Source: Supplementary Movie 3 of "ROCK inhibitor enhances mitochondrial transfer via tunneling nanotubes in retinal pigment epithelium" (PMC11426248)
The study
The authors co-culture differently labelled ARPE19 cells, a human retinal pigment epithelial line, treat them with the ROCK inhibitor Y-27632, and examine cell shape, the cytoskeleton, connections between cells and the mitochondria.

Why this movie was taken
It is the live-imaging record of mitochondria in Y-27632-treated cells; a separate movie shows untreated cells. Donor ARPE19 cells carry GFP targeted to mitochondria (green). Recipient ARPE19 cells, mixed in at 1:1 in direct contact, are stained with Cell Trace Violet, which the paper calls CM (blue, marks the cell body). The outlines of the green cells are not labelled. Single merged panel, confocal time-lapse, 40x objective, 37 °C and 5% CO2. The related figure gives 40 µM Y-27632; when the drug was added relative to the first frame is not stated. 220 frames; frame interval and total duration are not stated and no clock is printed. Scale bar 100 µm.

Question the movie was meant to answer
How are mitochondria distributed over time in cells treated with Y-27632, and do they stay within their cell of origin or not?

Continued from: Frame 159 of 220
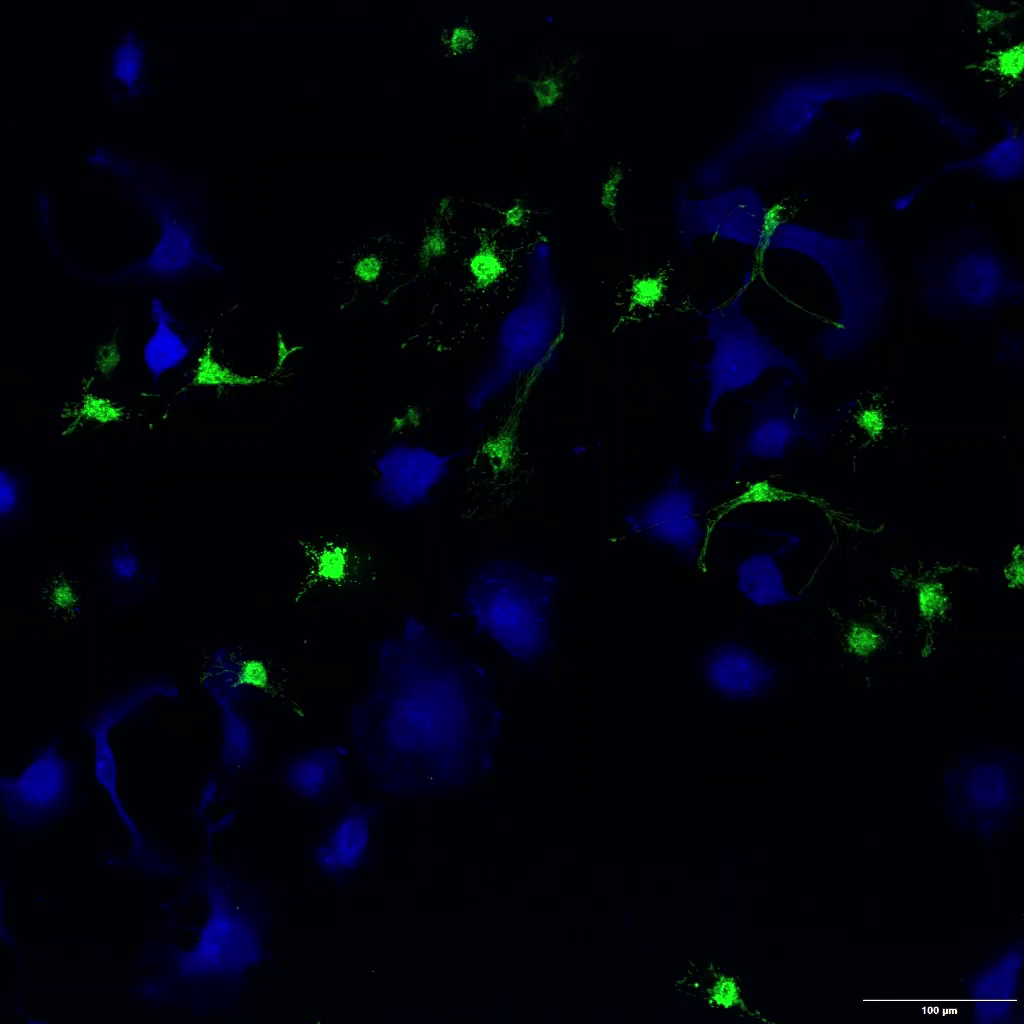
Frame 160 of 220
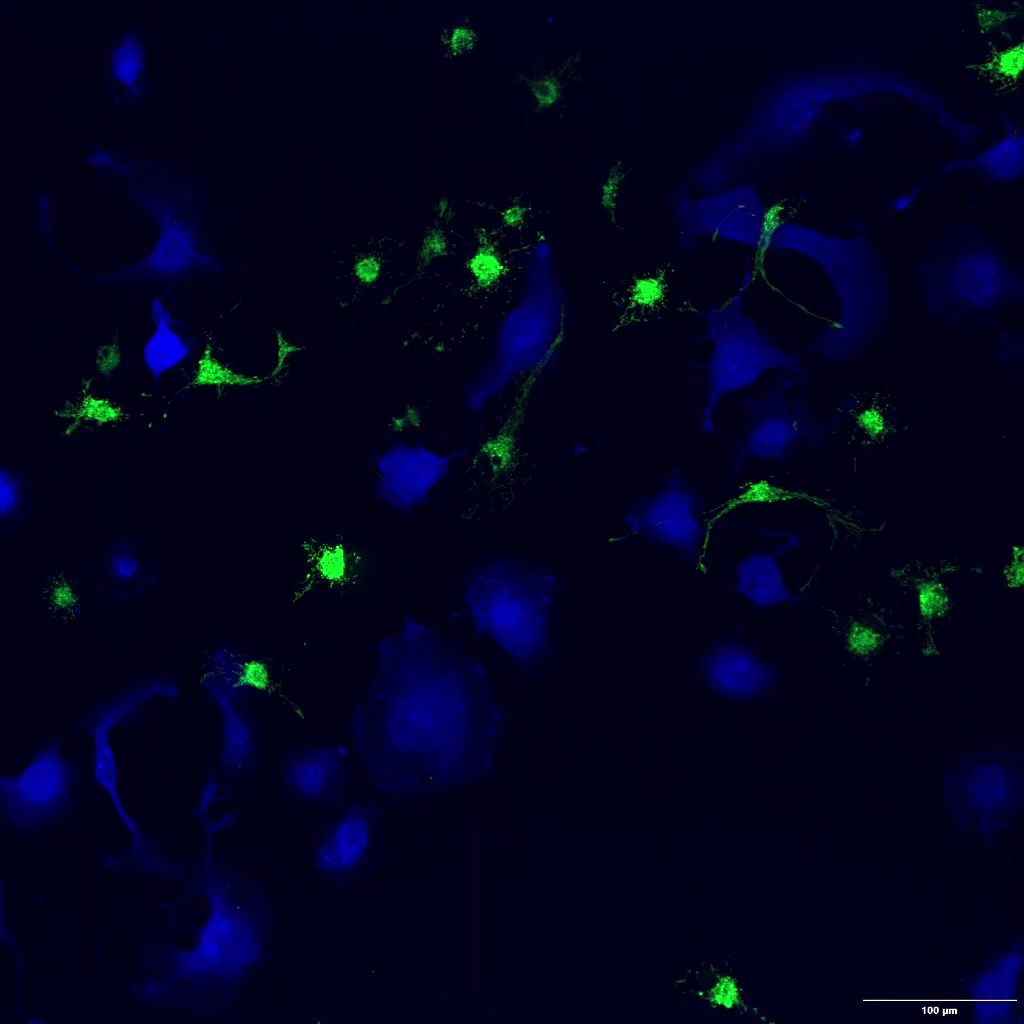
The cells hold their arrangement across this single step, and only individual mitochondria shift within their donors. CM signal lifts slightly everywhere, including the cell-free substrate, so the clearer recipient tails, such as the long curved one above the left-hand pair, reflect a detection or background change and not new spreading or dye release.

The right-side donor keeps its arched, two-armed network, but the thin branch to the round recipient beneath the arch now appears as separate pieces along the same curve. Mitochondria are probably sparse in that process and slip in and out of the focal plane, so the gaps show neither breakage nor delivery. The faint file across the previously traversed recipient stays in line with the far-tip streak, which keeps favouring a persistent donor process, although the membrane is unlabelled. The left-hand pair is still separated by scattered pieces, and no recipient contains a clear GFP network.

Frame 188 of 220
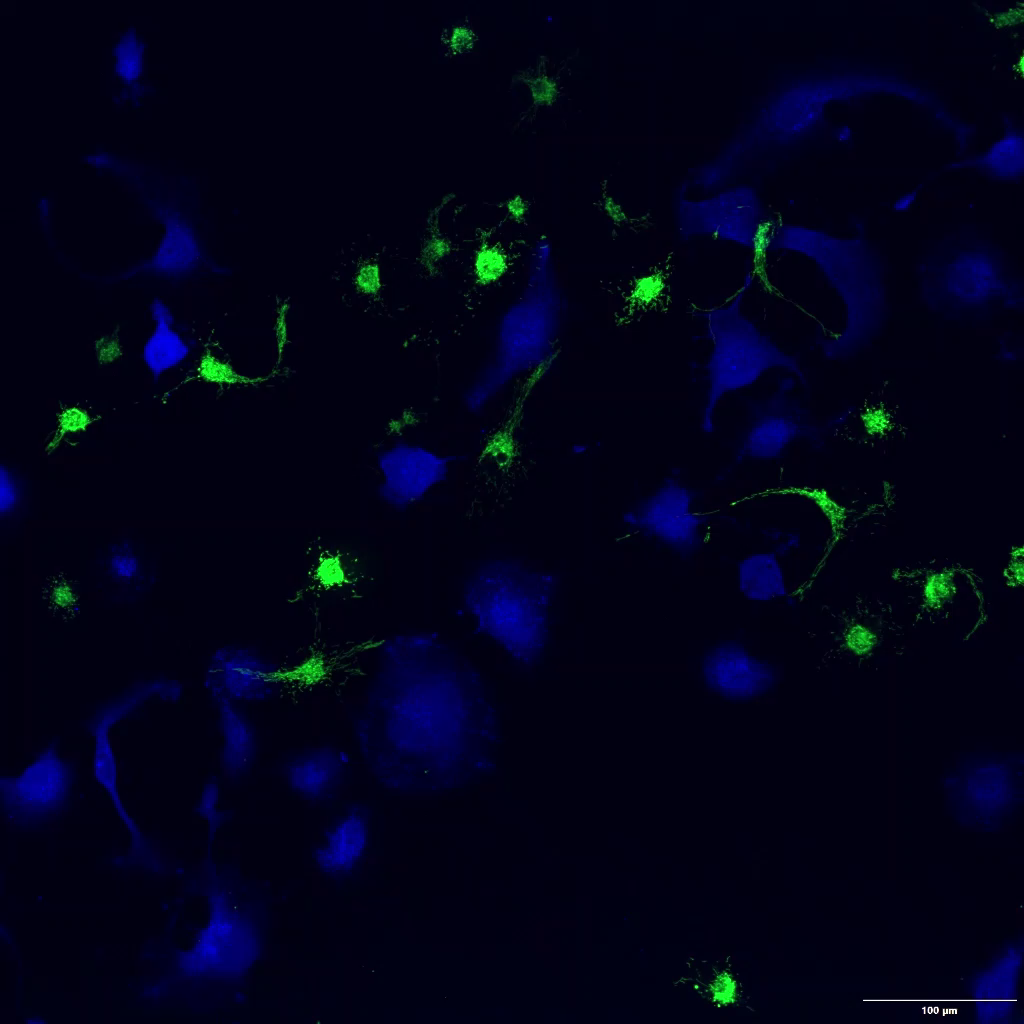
Several donors move their cell bodies along processes they had already filled. The right-side donor slides its perinuclear mass roughly 45 µm along its own arch, faster late on. It drains the arm beside the traversed recipient and keeps another leading to that cell, in line with the far-tip streak, which strengthens the donor-process reading. One piece remains outside CM near the abandoned arm, its owner unclear. The branch to the round recipient beneath the arch becomes denser.

The donor between the giants does the same more slowly, shifting about 14 µm down its arm across the lower giant and leaving behind a thin arc of mitochondria over that giant, now separated from it. Beyond the bridge, a fine thread again lies over the edge of the recipient's CM-labelled body, in places meeting the donor's file; a side branch is likely, but entry can't be excluded.

The lower-left donor migrates off the recipient it had covered, advancing steadily toward the large spread recipient: its rear filaments still overlie the recipient left behind, while leading ones reach toward the large cell. The rear filaments mostly trace back to the donor, so a trailing process explains them better than delivery. The left-hand pair separates further, yet an aligned dotted file persists between them. I see no independent GFP network in a recipient.

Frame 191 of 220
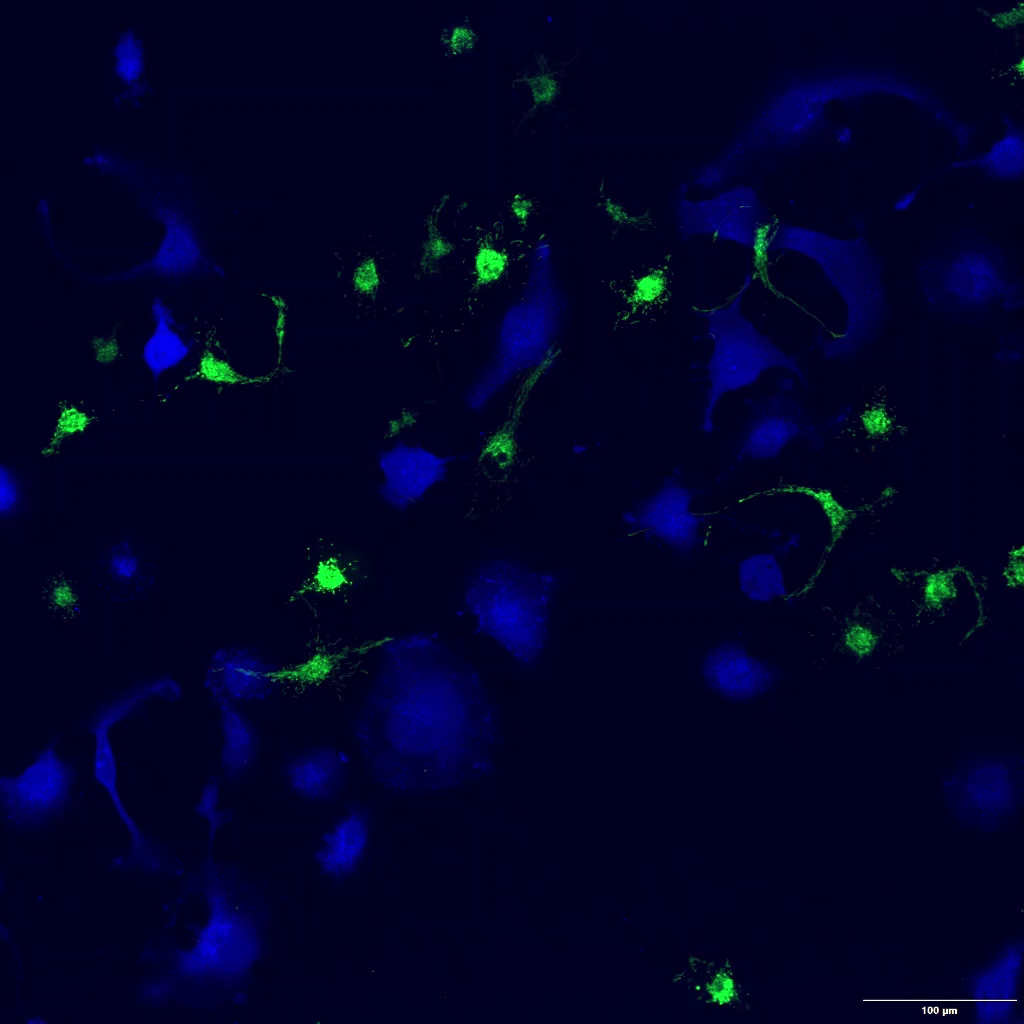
The donors keep shuttling mitochondria along processes they already have, and most cell bodies move little. The lower-left donor is the clearest exception: its nuclear region edges on toward the large spread recipient, and its leading filaments gather into a narrower file that touches that cell's margin. Its rear filaments still cover the recipient behind it, so it has yet to withdraw its trailing process.

The right-side donor keeps its file in line with the far-tip streak, which slides several micrometres back toward the donor. Retrograde movement in a persistent donor process would explain this, though the shift is small. Over the lower giant, separate pieces join into a thin arc that points toward the donor now sliding away across the same giant but ends short of it; a trailing process is likelier than delivery, and its owner isn't shown.

The left-hand pair's dotted link thins, while the inner donor's arm bends into a hook at its tip. Higher CM background explains the apparent brightening between cells. No recipient shows an independent GFP network.

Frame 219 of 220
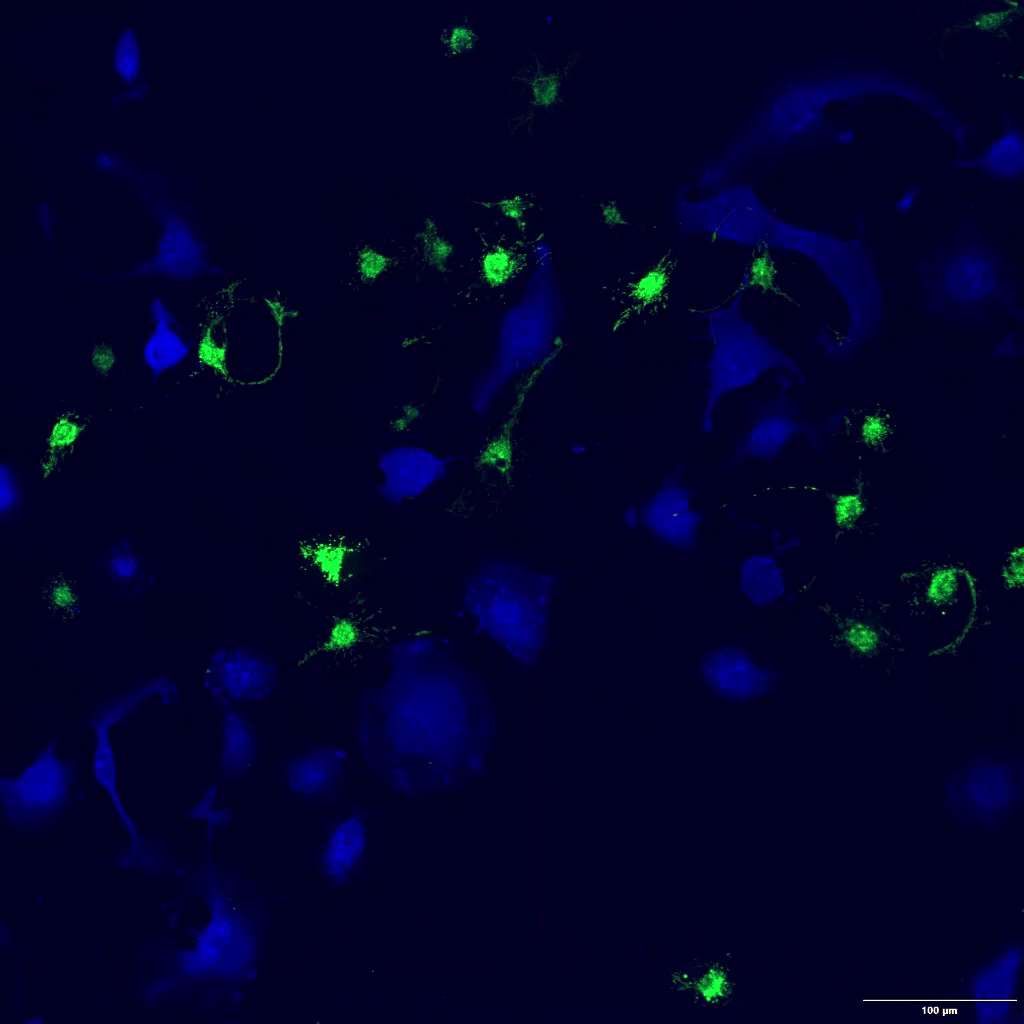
Several donors now gather their mitochondria back around the nucleus, as retrograde transport or process withdrawal would do. The right-side donor shows it best. Its file toward the traversed recipient thins into a dotted line first, then its lower branch, and the piece stranded near the abandoned arm rejoins the file. The far-tip streak shortens and travels from beyond the recipient's tip back across its CM-labelled body toward the donor, about 25 µm in the last several frames. Crossing the whole cell on one straight line toward its source fits a donor process passing over or under it.

The lower-left donor withdraws its rear filaments from the recipient behind it, but one compact speck stays at that cell's far CM-labelled rim and edges outward, not toward the donor, until more than 30 µm separates it from donor GFP. A mitochondrion left in the recipient, or in shed donor membrane, would look alike; this is the best remaining candidate.

The donor between the giants slides off the lower giant into the gap and compacts, stranding pieces at the giant's curved edge while its arc and the thread over the recipient below remain. The left-hand inner donor fills a second arm, nearly enclosing a space, while the link to its partner thins to a few specks. Withdrawal this extensive weakens my suggestion that poor retraction keeps such tails in place. No recipient gains an independent network.

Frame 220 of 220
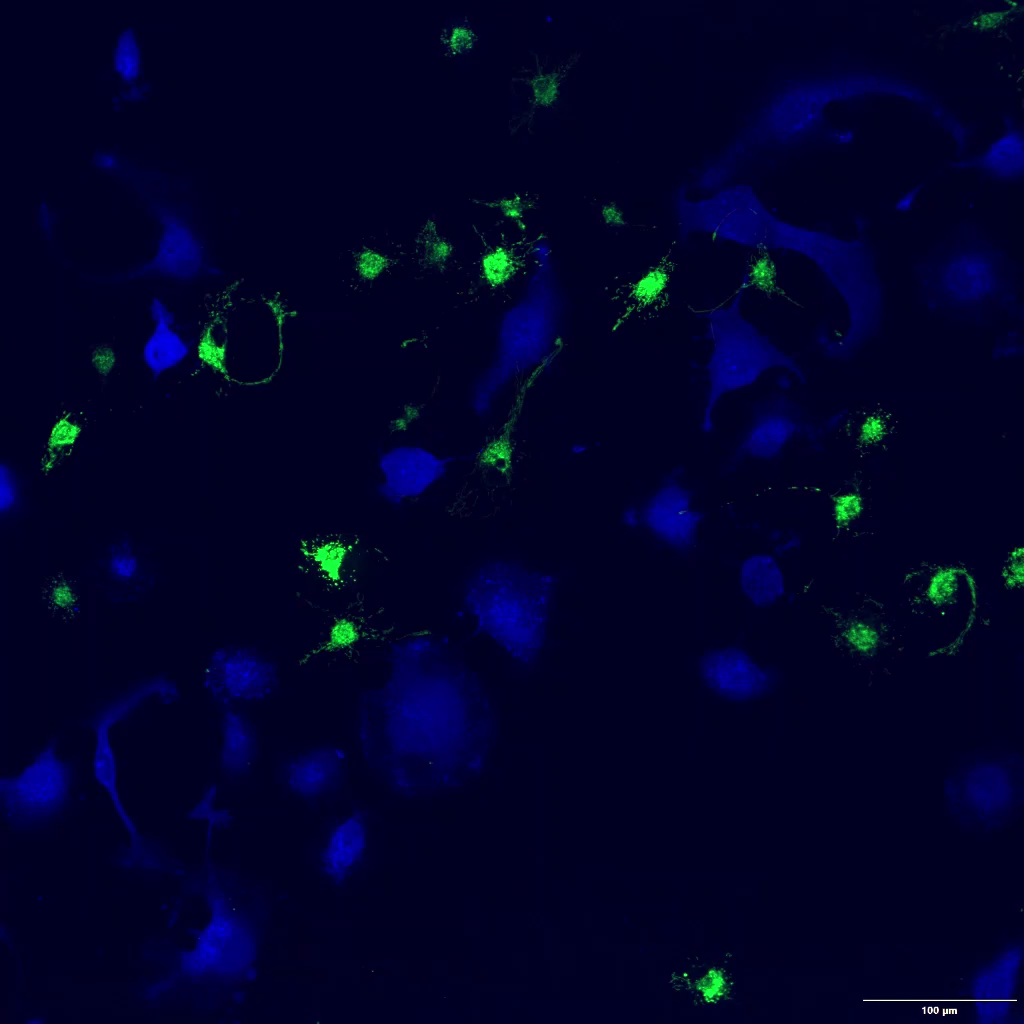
The cells hold their arrangement in this last step, while individual mitochondria keep moving along donor processes. The lower-left donor's separate piece beside the large spread recipient becomes part of a longer file leading back to its own network, so that piece was probably never delivered. The former far-tip streak, now over the traversed recipient's body, moves another 4 µm or so toward the right-side donor along the same line, continuing a retreat and not starting a new event. The left-hand inner donor keeps its nearly closed pair of arms, with a few specks still between it and its former partner.

Across the movie, donor mitochondria repeatedly reach, cross and withdraw from recipients, and none visibly establishes a network there. They appear to stay largely within their donors. The exceptions I can't settle are small: the speck at the far rim of the recipient the lower-left donor left, the arc over the lower giant, and the thread over the recipient beneath the bridge. Unlabelled donor membranes leave rare transfers possible, and whether Y-27632 causes any of this requires comparison with untreated cells.

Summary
ARPE19 donors keep most mitochondria around the nucleus and repeatedly send some into long arms, probably on microtubules, then withdraw or redistribute them. Times are frame numbers; no clock is given. At frame 1 most donor networks are compact or radial. By frame 92 several are polarised: the donor at the giant recipients runs a file across the lower giant, and the lower-centre donor leaves a cluster at a neighbouring recipient's margin, which returns donorward by 142. The right-side donor migrates to another recipient, crosses it with mitochondria by 129, becomes a two-armed arch by 159, then slides back along it and compacts by 219–220. The lower-left donor moves off the recipient it overlay between 160 and 219, and the giant-side donor slides off the lower giant into the gap beneath it. Recipients retract early: the lower giant narrows from about 69 to 44 µm by frame 63, and thin margins become tails, though focus and display changes alter outlines. Such shapes fit weakened ROCK–myosin contractility, but drug timing is unknown.

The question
Partly. Distribution is clear: mitochondria concentrate perinuclearly, extend into long processes (92, 129, 159) and often return (142, 219–220). Most appear to stay in their donor, and no recipient visibly gains a network. The two best-followed candidates were both taken back: the lower-centre rod by 142, and the right-side donor's far-tip streak, which crosses back over the recipient's body between about 212 and 220. Three small ones remain: a speck at the far rim of the recipient the lower-left donor left, kept to 220 with over 30 µm to the nearest donor GFP; an arc over the lower giant, stranded as its donor moved away; and a thread over the recipient beneath the bridge. Donor membranes are unlabelled, so origin is not settled. In untreated ARPE-19 cells, nanotubes containing mitochondria hang free of the substrate and lack microtubules (PMC3310865); the arms here look lowest-lying, so many may be ordinary processes. The paper's untreated movie shows rounded cells with compact mitochondria and no long arms, but its labelling and timing are not matched, so a Y-27632 effect is suggested, not shown.

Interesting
First, two donors move their perinuclear mass along arms they had already filled: the right-side one roughly 60 µm back along its arch (159–220), the giant-side one about 43 µm across the giant (142–220). Existing arms may act as tracks for nuclear movement, as leading processes do in migrating neurons (PMC7490296). I am confident of the shift, not the mechanism. Nuclear, tubulin and membrane markers, with dynein or myosin II inhibition, could test it.

Second, donors and recipients form curved arms around cell-free spaces; the left-hand inner donor forms a nearly closed loop by 220. Weak contractility may leave arms anchored while the sheet between them retracts. The shape is clear, the cause a guess. Drug washout, blebbistatin and adhesion markers could test it.

Third, isolated mitochondrial pieces remain away from donors at 220, including the rim speck and pieces at the giant's curved edge. They may sit in thin processes, have been transferred, or be shed; other migrating cells discard damaged mitochondria in migrasomes, which neighbours can take up (PMC9023195). Confidence is low. Membrane and migrasome markers, membrane-potential dye and z-stacks could distinguish these.

